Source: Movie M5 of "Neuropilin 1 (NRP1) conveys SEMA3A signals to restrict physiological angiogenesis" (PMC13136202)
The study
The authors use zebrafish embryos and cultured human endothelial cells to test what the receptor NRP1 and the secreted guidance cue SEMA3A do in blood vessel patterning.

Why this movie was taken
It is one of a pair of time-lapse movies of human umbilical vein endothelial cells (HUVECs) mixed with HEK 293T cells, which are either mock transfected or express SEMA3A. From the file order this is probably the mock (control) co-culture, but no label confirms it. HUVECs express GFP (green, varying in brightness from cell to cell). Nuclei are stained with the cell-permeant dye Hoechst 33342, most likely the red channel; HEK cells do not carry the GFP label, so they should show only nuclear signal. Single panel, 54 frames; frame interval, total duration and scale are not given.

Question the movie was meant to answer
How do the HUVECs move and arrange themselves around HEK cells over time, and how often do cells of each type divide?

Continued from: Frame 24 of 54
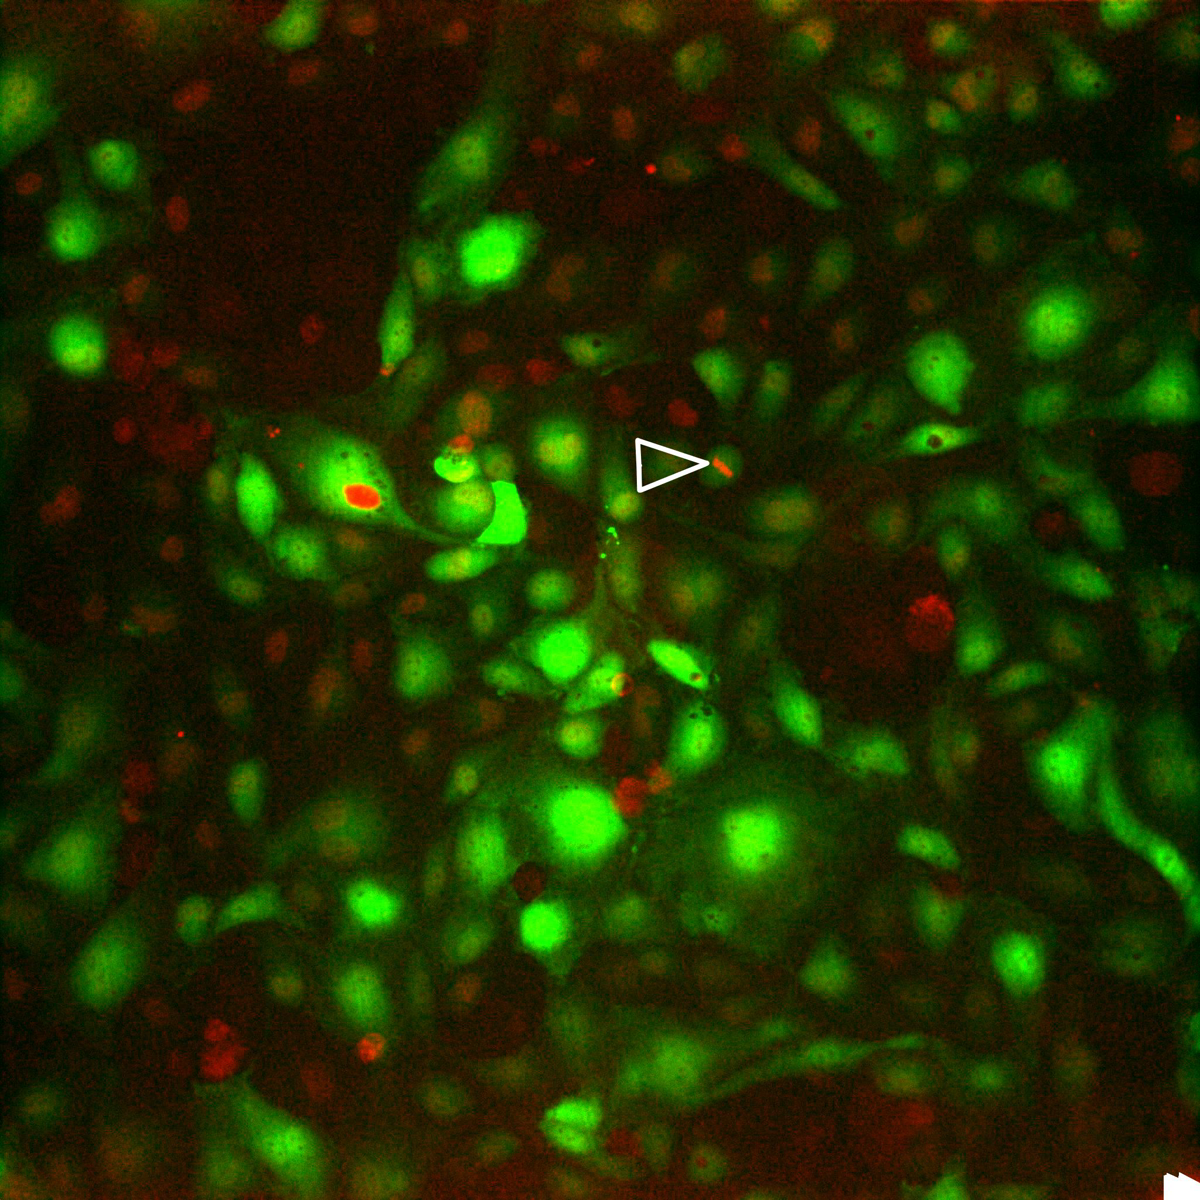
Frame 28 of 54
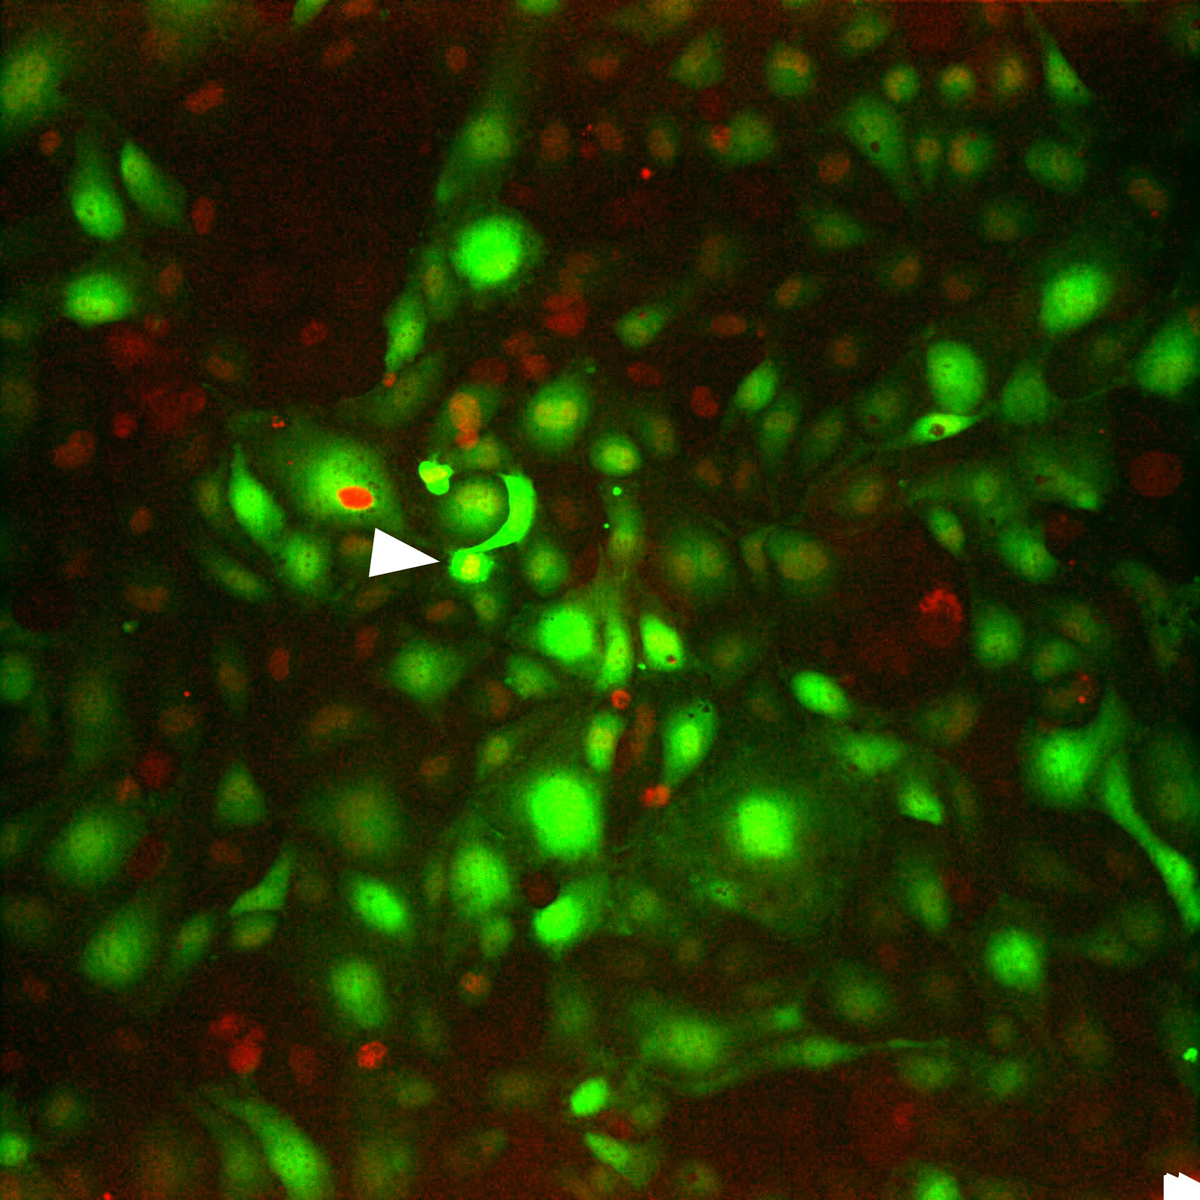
The marked mitotic cell completes chromosome segregation while a bright HUVEC prepares to divide. In the first cell, the plate seen at frame 24 has split into two parallel bars by frame 25, as sister chromatids are pulled apart, and weak GFP still fills both rounded daughters. By frames 26 and 27 the daughter nuclei are dim and broader, probably decondensing, and the GFP around them thins as they flatten. The authors mark this division with an open arrowhead but use a filled one for the bright HUVEC, which may separate HEK from HUVEC divisions. The GFP still favours a dim HUVEC, so the cell's identity is unsettled.

The HUVEC at the filled arrowhead shortens and rounds up by frame 28 while its central Hoechst signal strengthens, consistent with mitotic entry, though no plate is visible. Near the lower edge, the two bright lobes part by frame 26 without showing condensed chromatin, as overlapping neighbours would.

HUVECs now enter the ground that had been GFP-free around the large patch: a dim one has its nucleus inside the upper margin by frame 28, and a bright one pushes in from below. Any exclusion there was therefore temporary.

The wedge-shaped HUVEC narrows into a crescent around its rounded neighbour. One dying body disappears from beside the swollen HUVEC, probably by detaching.

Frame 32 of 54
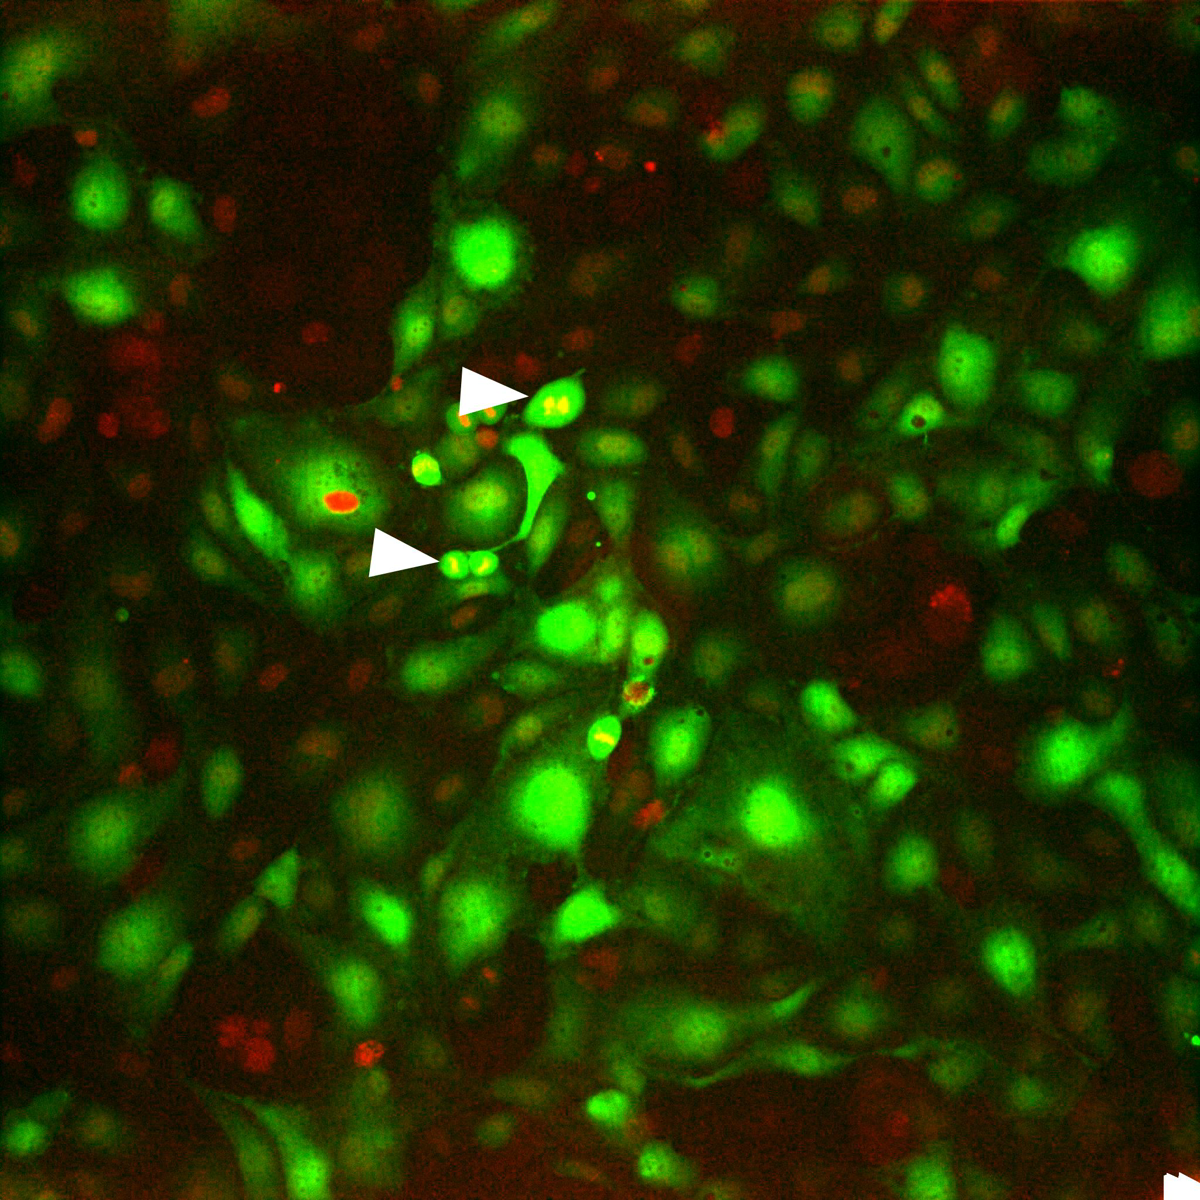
Several HUVECs reach mitosis close together in time. The marked one below the crescent-shaped cell forms a metaphase plate by frame 30, and by frame 31 its chromatids have segregated into two GFP-positive bodies, confirming that its rounding was mitotic entry. A second filled arrowhead marks a GFP-positive neighbour that has compacted by frame 32 with two chromatin clumps in one cell body. Its nucleus was already two-lobed before condensing, so this is probably prometaphase; the mark supports filled arrowheads meaning HUVEC divisions. A slender HUVEC beside the swollen one rounds up with a plate by frame 32. Near the lower edge, an unmarked cell splits its plate by frame 31 into two weakly GFP-filled bodies, more likely a dim HUVEC than HEK.

HUVECs continue to cover the ground cleared around the large patch, where GFP signal now spreads over about half of it.

A dying Hoechst-rich body becomes ringed by GFP from frame 31, and the HUVEC above reaches down to it. This suggests engulfment, known in other endothelial work (PMC4859537), though wrapping or overlap remains possible. The crescent HUVEC broadens at one end and thins at the other, probably polarising to crawl away.

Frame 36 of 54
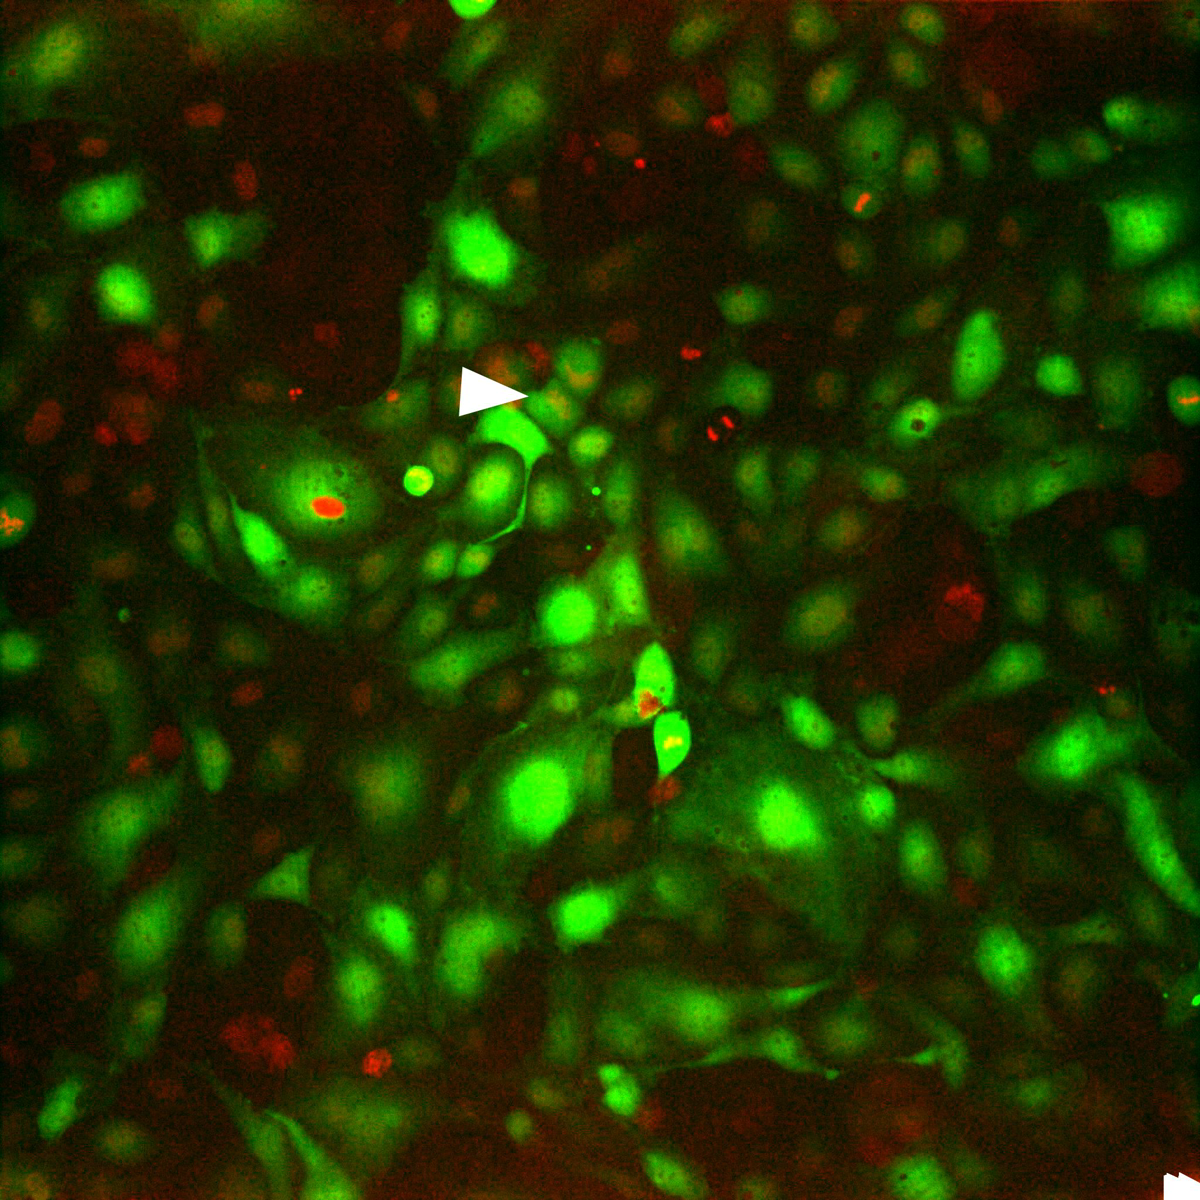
The co-culture stays strongly proliferative, and a probable HEK cell now divides in full view. Its GFP-free nucleus is clumped at frames 33 and 34, forms a metaphase plate by 35 and splits into two parallel bars by 36. The rounded body looks darker than its surroundings, which makes a dim HUVEC less likely. Just above, a second GFP-free nucleus condenses at 35 and forms a plate by 36.

The upper marked HUVEC forms a single plate at frame 33 and separates at 34. The slender HUVEC beside the swollen one divides by 33, and its daughters quickly respread. The HUVEC beside the dying body shows a plate by 35; the plate's changed angle at 36 suggests spindle rotation. GFP-positive cells near both side edges also have condensed chromatin.

The crescent HUVEC shifts its body toward the upper daughters while its tail thins to a thread, supporting polarised crawling with a still-attached rear. The dying body now sits in the lower end of the HUVEC above, strengthening engulfment, though overlap remains possible.

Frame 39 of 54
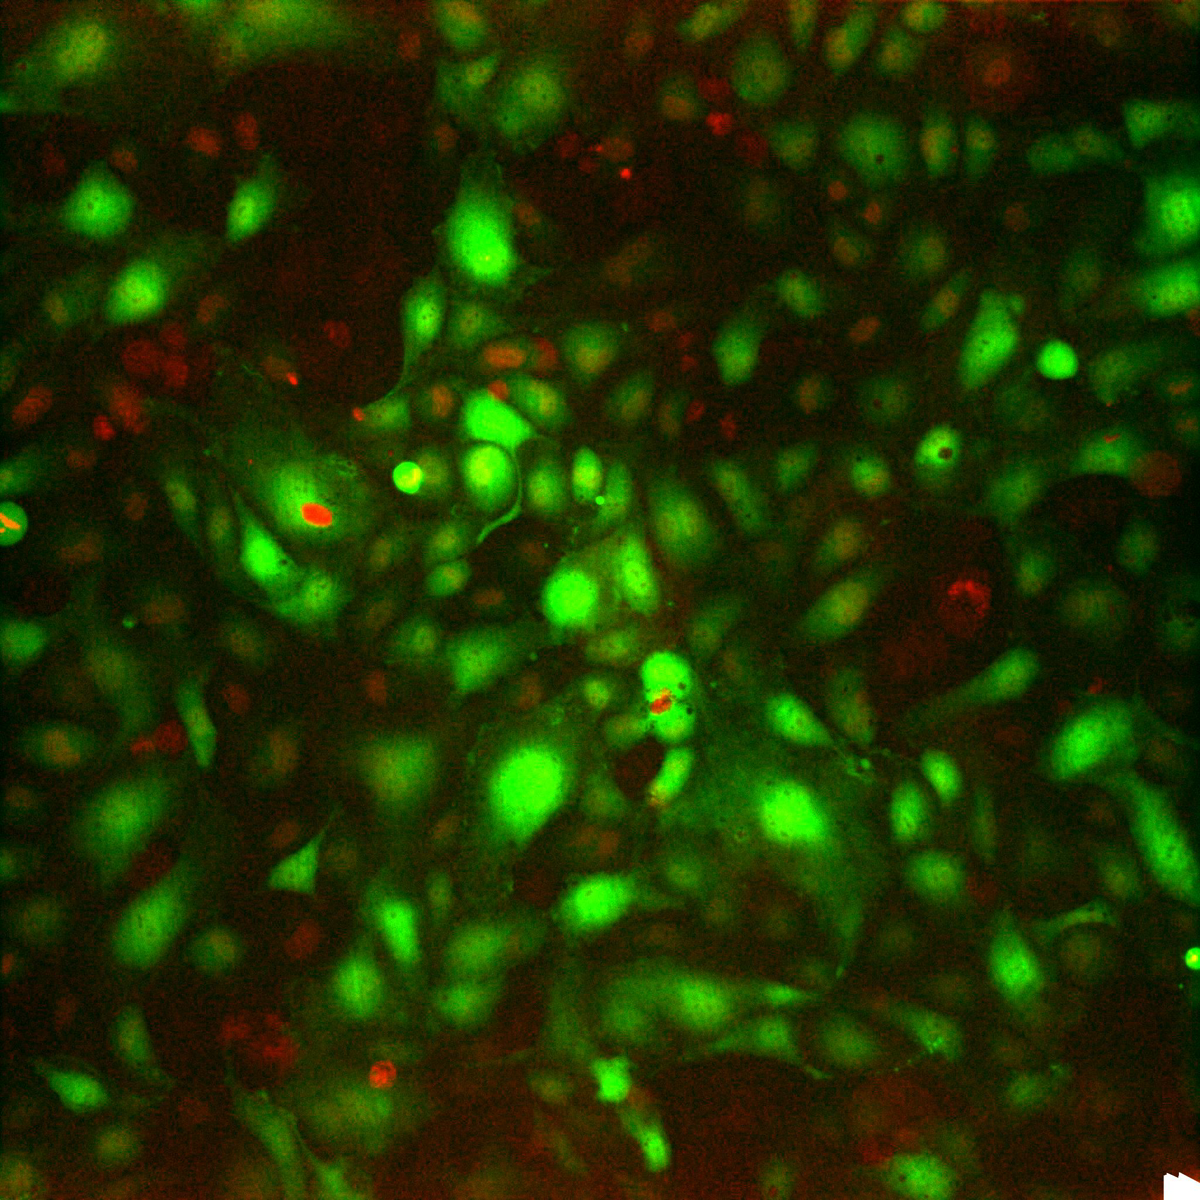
Mitoses already under way finish, showing both cell types dividing side by side. The HUVEC beside the dying body segregates its chromatids and furrows by frame 37; by 38 it is two bodies still pressed together, and by 39 its Hoechst bars have faded, probably as chromatin decondenses. The lower daughter quickly elongates along the rim of the GFP-free gap. A HUVEC at upper right also splits its plate by 37.

The probable HEK cell's chromatin bars move apart by 37, then dim and broaden. Just above, another GFP-free plate splits at 37 and decondenses by 38, a second likely HEK division. The HUVEC at the left edge is slower: it stays rounded with V-shaped condensed chromatin, perhaps from poor alignment or a tilted plate.

The dying body stays within GFP, bordered by dark, vacuole-like spots, but the upper daughter now abuts its host, so uptake and sandwiching between cells are hard to separate. The crescent HUVEC barely advances and keeps its thread-like tail, suggesting its rear remains anchored.

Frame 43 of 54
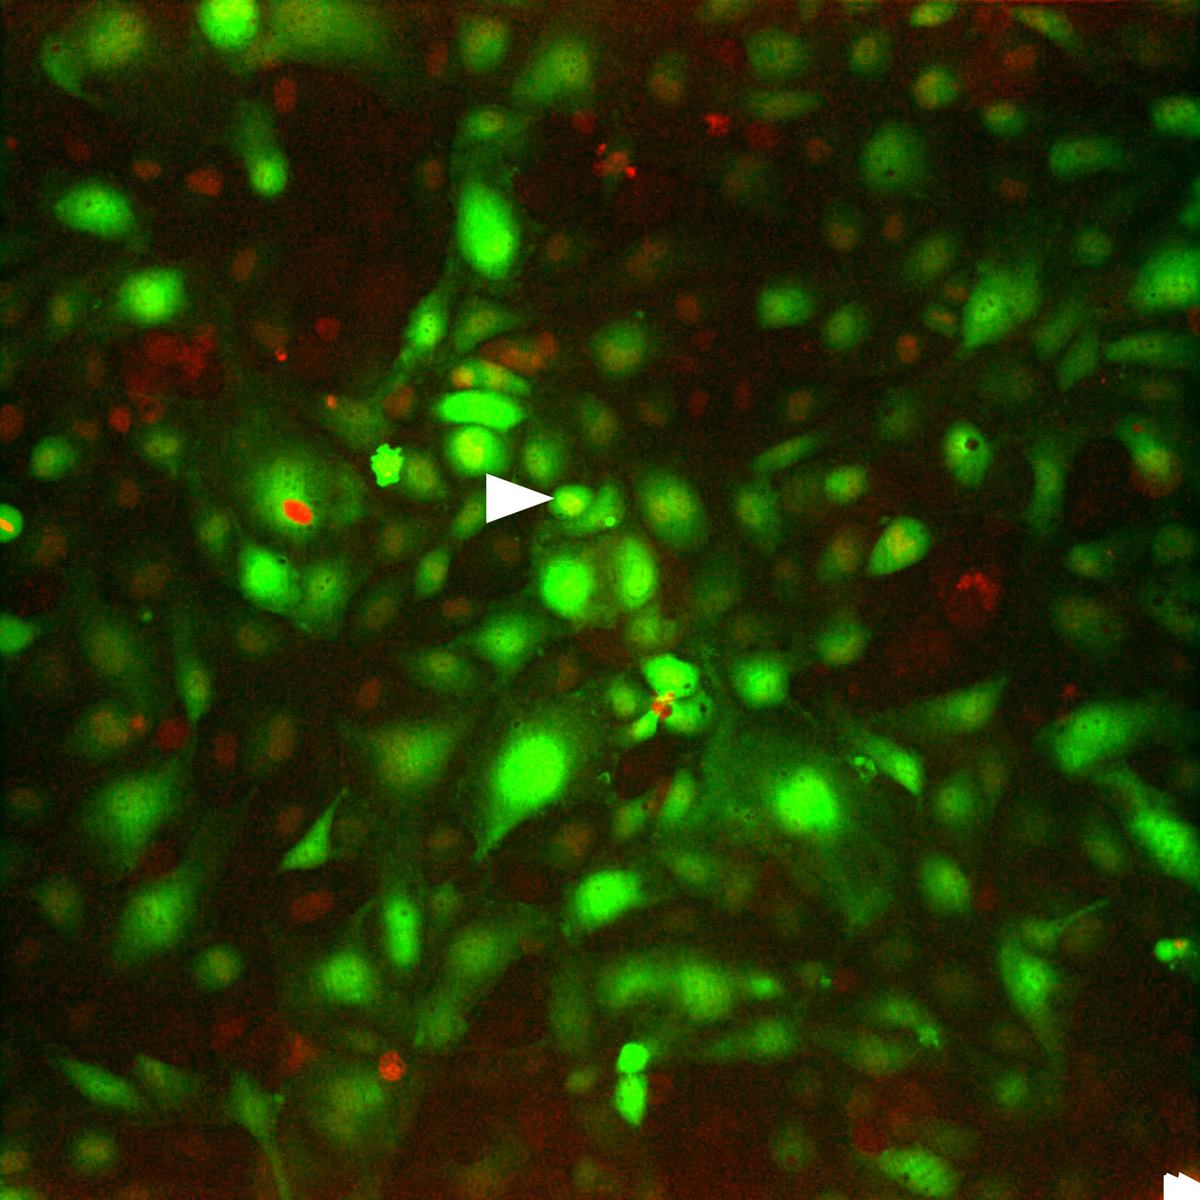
The HUVECs keep dividing and remodelling their adhesions. The arrowhead marks a small GFP-positive cell that shortens and rounds from frame 41, with stronger diffuse Hoechst signal by 43, consistent with early mitotic entry though no plate has formed. To its right, at the rim of the large patch, another HUVEC brings its chromatin into coarse clumps by 43, also entering mitosis. At the left edge, the V-shaped chromatin becomes a single bar by frame 40 that is still unsplit, suggesting late alignment or a tilted plate, with anaphase still pending.

The crescent HUVEC loses its thread-like tail between frames 41 and 43 and becomes a compact ellipse beside its rounded neighbour, as expected when rear adhesions release or the tail breaks. Near the very broad cell, a small HUVEC that had stayed rounded turns lobed, briefly smooths, then blebs again. It keeps its GFP and shows no bright, fragmented chromatin, so strong cortical contraction is clearer than apoptosis.

The Hoechst-rich dying body separates into clumps where several GFP-positive lobes meet. This weakens my earlier engulfment reading and favours trapping between cells, although partial uptake remains possible.

